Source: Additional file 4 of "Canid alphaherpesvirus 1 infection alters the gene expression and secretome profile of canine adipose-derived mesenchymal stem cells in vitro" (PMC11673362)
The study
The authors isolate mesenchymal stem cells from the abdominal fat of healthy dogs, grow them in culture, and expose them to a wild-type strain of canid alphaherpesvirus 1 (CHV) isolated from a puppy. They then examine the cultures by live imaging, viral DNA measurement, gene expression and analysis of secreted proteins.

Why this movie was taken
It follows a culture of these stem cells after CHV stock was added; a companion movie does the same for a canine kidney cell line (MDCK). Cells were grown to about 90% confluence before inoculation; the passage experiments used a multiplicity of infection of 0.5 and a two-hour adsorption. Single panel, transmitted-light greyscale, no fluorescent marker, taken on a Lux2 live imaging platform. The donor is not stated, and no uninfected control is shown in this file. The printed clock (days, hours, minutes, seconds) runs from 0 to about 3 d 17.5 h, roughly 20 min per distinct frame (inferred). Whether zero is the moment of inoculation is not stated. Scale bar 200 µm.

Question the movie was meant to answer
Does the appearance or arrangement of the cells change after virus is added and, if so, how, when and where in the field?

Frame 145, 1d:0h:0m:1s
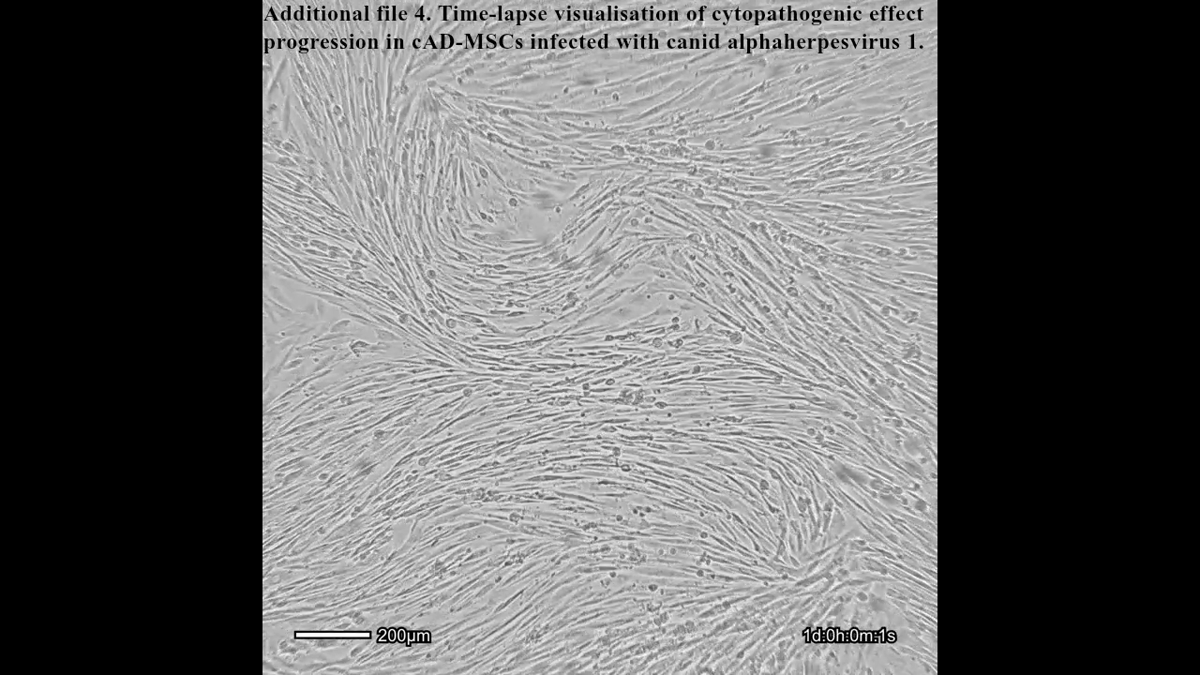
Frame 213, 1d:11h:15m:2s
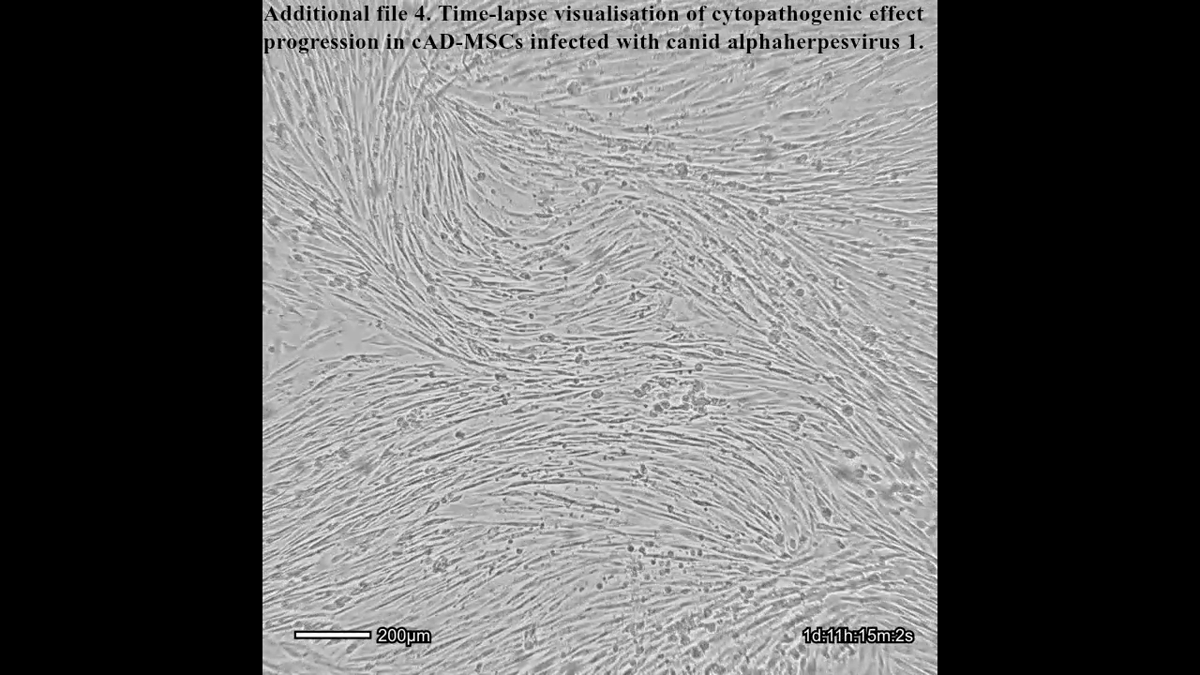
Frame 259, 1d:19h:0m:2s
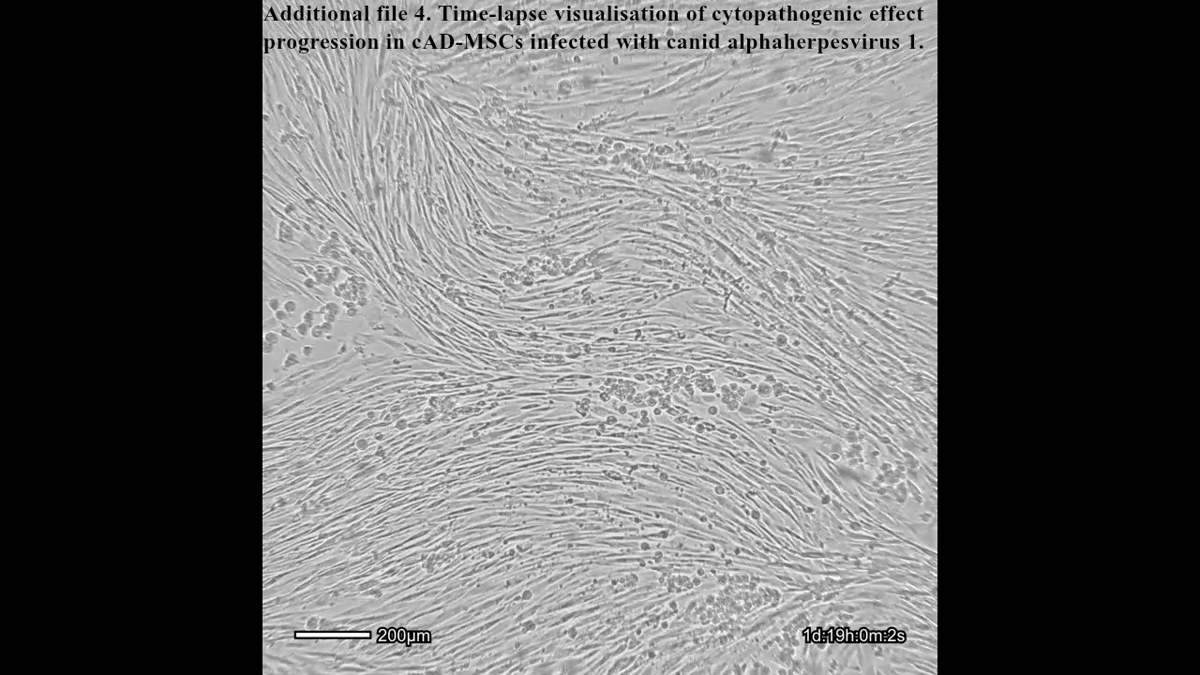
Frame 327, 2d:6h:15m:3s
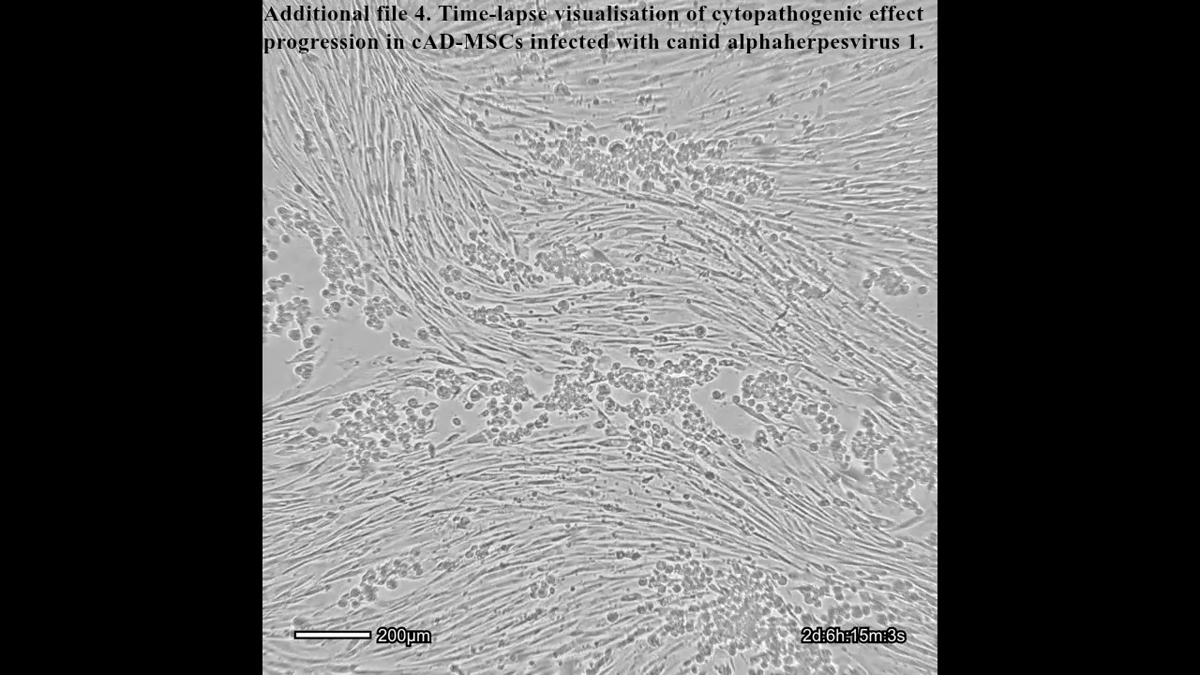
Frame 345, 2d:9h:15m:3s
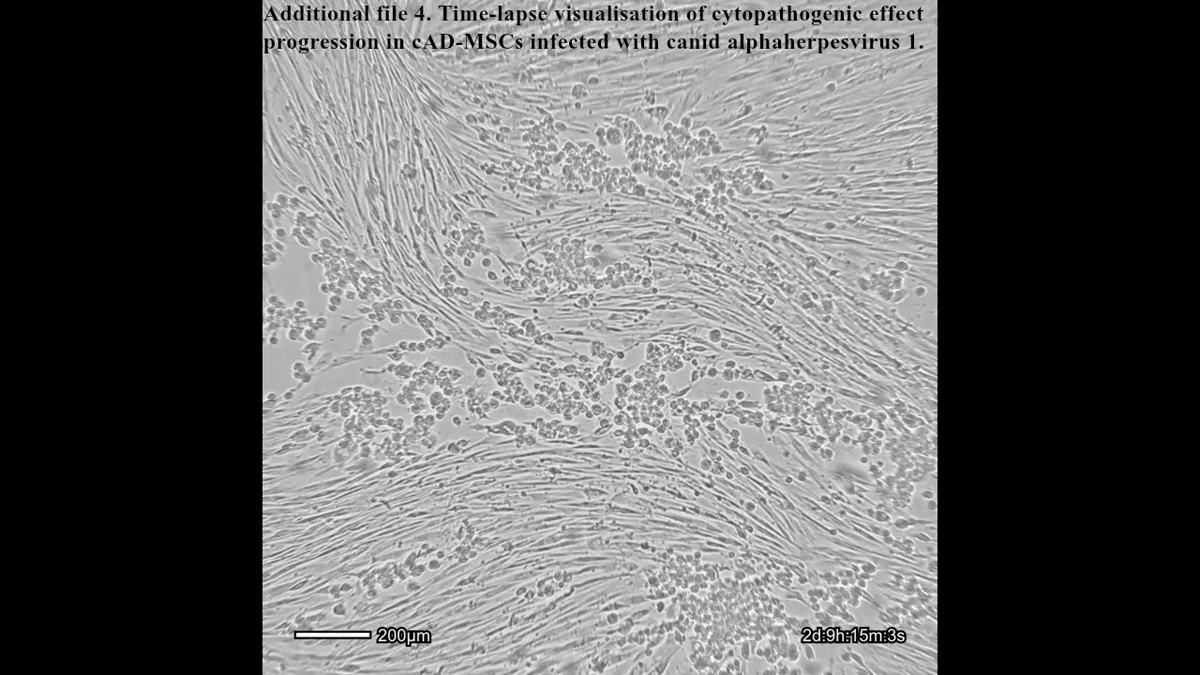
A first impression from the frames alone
A handful of separate foci, far fewer than the nominal virus dose would predict. Seen: most cells stay spread past 1 d 11 h, and damage grows from roughly six to eight discrete sites in a field holding very many cells. Known: if the multiplicity of 0.5 used for the passage experiments also applied here, Poisson statistics predict that roughly 40% of cells receive at least one infectious unit, which should give widespread rounding within the first cycle or so. Inference: either the effective dose on these stem cells was much lower than the titre suggests, most infections stalled or were delayed, or a few highly permissive cells seeded the plaques. A permissive subpopulation would be biologically notable.

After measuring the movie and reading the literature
Virus damage starts in few scattered patches
In one infected dog stem-cell culture, damage grew on the second day from five to eight large patches (18 counting small ones) among very roughly 1,400-1,900 cells, fewer than a dose of 0.5 virus per cell would predict, but the dose and number of infected cells in this movie are unknown and six of six other donors pictured in the paper were almost fully damaged by 48 hours.

What is missing comes first. The dose of this movie is not stated, and no antigen stain, dose series or matched mock movie is available. The cause of the pattern is therefore untested.

What is seen, in one field of one culture: after a day with little change, rounded cells gather in patches. Rounded area rises from about 1% before 1 d to 4.7% at 1d11h, 14.6% at 2d0.5h and 25% at 2d6h. Five to seven patches exceed 0.02 mm² at 1d19h-2d0.5h, and five to eight exceed 0.01 mm². New rounding is enriched beside old patches (47% within 60 µm against 19% for unaffected tissue, 259->327), as in plaque growth.

Three measurements narrow the claim. Counting small patches there are 18 by 2d6h, nine of which appear after 1d19h. In 213->293, 55% of new rounding lies over 120 µm from any older patch. And single round objects outside patches rise by about 80 from baseline after 1 d, though many look like debris. Against a crude 1,400-1,900 cells, foci amount to 0.4-1.3 per 100 cells; with every excess round object, about 5-7 per 100. Poisson at MOI 0.5 gives 39. The shortfall is thus 30-100-fold for foci but only 5-8-fold for visible rounding, and rounding is not infection.

The MDCK movie is more diffuse: at 20-22% affected area, 76% of 150-µm tiles are touched against 47% here, by separately trained classifiers. Pair-clustering did not separate the two. MDCK too rounds only 9-10% of its area by 1d7h-1d11h, so delayed rounding is not peculiar to stem cells; its dose is equally unconfirmed.

The source figure weighs most. Six of six donors in Fig. 2C are almost wholly rounded 48 h after infection, when this movie is about 15% affected. Sparse foci cannot be generalised to these cells.

The paper already reports 'focal cell rounding' at 24-48 h and proposes abortive infection from passage data; Fig. 2B shows this field. That nominal dose overstates productive herpesvirus infection is known (HSV-1 in fibroblasts), as is later damage at low dose in human placental stem cells. Left as new are only the focus count and its mismatch with nominal dose and Fig. 2C.

I favour a low effective dose with local and secondary spread (inference, about 60%). Stalled infections remain possible (20%); a stable permissive subpopulation is unlikely (5%), since about 60-65% of the area is finally affected.

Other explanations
1) Many cells infected but most infections stall or are delayed (about 20%). For: late-born patches (9 of 18) and excess single round objects; authors infer abortive infection from CPE and genome loss over passages; abortive cells known for HSV-1 in human fibroblasts. Against: no single-cell evidence here; 6 of 6 donors nearly fully rounded at 48 h.
2) Later passage, other dose or shifted clock (about 13%). For: dose, donor and passage not stated for the movie; CPE delayed in later passages; field jump at 1h15. Against: Fig. 2B shows this field and its legend says stock; the visible jump is only about 1 h in.
3) Stable permissive subpopulation (about 5%). For: primary cultures can be mixed (established knowledge). Against: about 60-65% of the area is finally affected, neighbours included; no marker data.
4) Artefact (<2%): foci are plain by eye; classifier baseline about 1%.

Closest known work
Nearest: PMC11673362 itself (opened): focal rounding in these cells and proposed abortive infection. Left as new: only a focus count in one field and its mismatch with nominal dose and with Fig. 2C.
PMC6570482 (opened, passages): HSV-1 in human fibroblasts; MOI 2 by Vero titre gave about 50% ICP4-positive cells, the low expressers judged abortive. Same idea that nominal MOI overstates productive infection; different virus and host, far milder shortfall.
PMC3734067 (opened, passages): human placental MSCs permissive to HSV-1/2; CPE from 16-24 h at high MOI, later at low MOI, both ending in complete destruction. Same dose-dependent delay; no focus counts.
PMC10374626 (opened, passages): cell-to-cell variability of HSV-1 in HeLa at MOI 0.3; not plaque seeding.
PMC9230387 (opened, passages): CHV-1 in polarized MDCK; apical infection inefficient and effective MOI possibly below nominal; epithelial cells.

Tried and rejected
Pair-clustering of detected rounded cells did not separate stem cells from MDCK (ratios mostly 1.1-1.4 in both; MDCK 1.6-2.1 at its earliest, sparse frames). This goes against a stem-cell-specific pattern; I give it little weight because the detector misses packed cells in clumps and picks up debris. The area comparison that does separate them uses two separately trained classifiers and is approximate. Arrival-time minima gave 25 'seeds' by frame 327, some early false positives. Single round objects outside patches were counted after the first draft and raised the upper bound on first-wave rounding. Duplicates (about a fifth of frames) and one field jump at frame 8-9, before the period of interest.

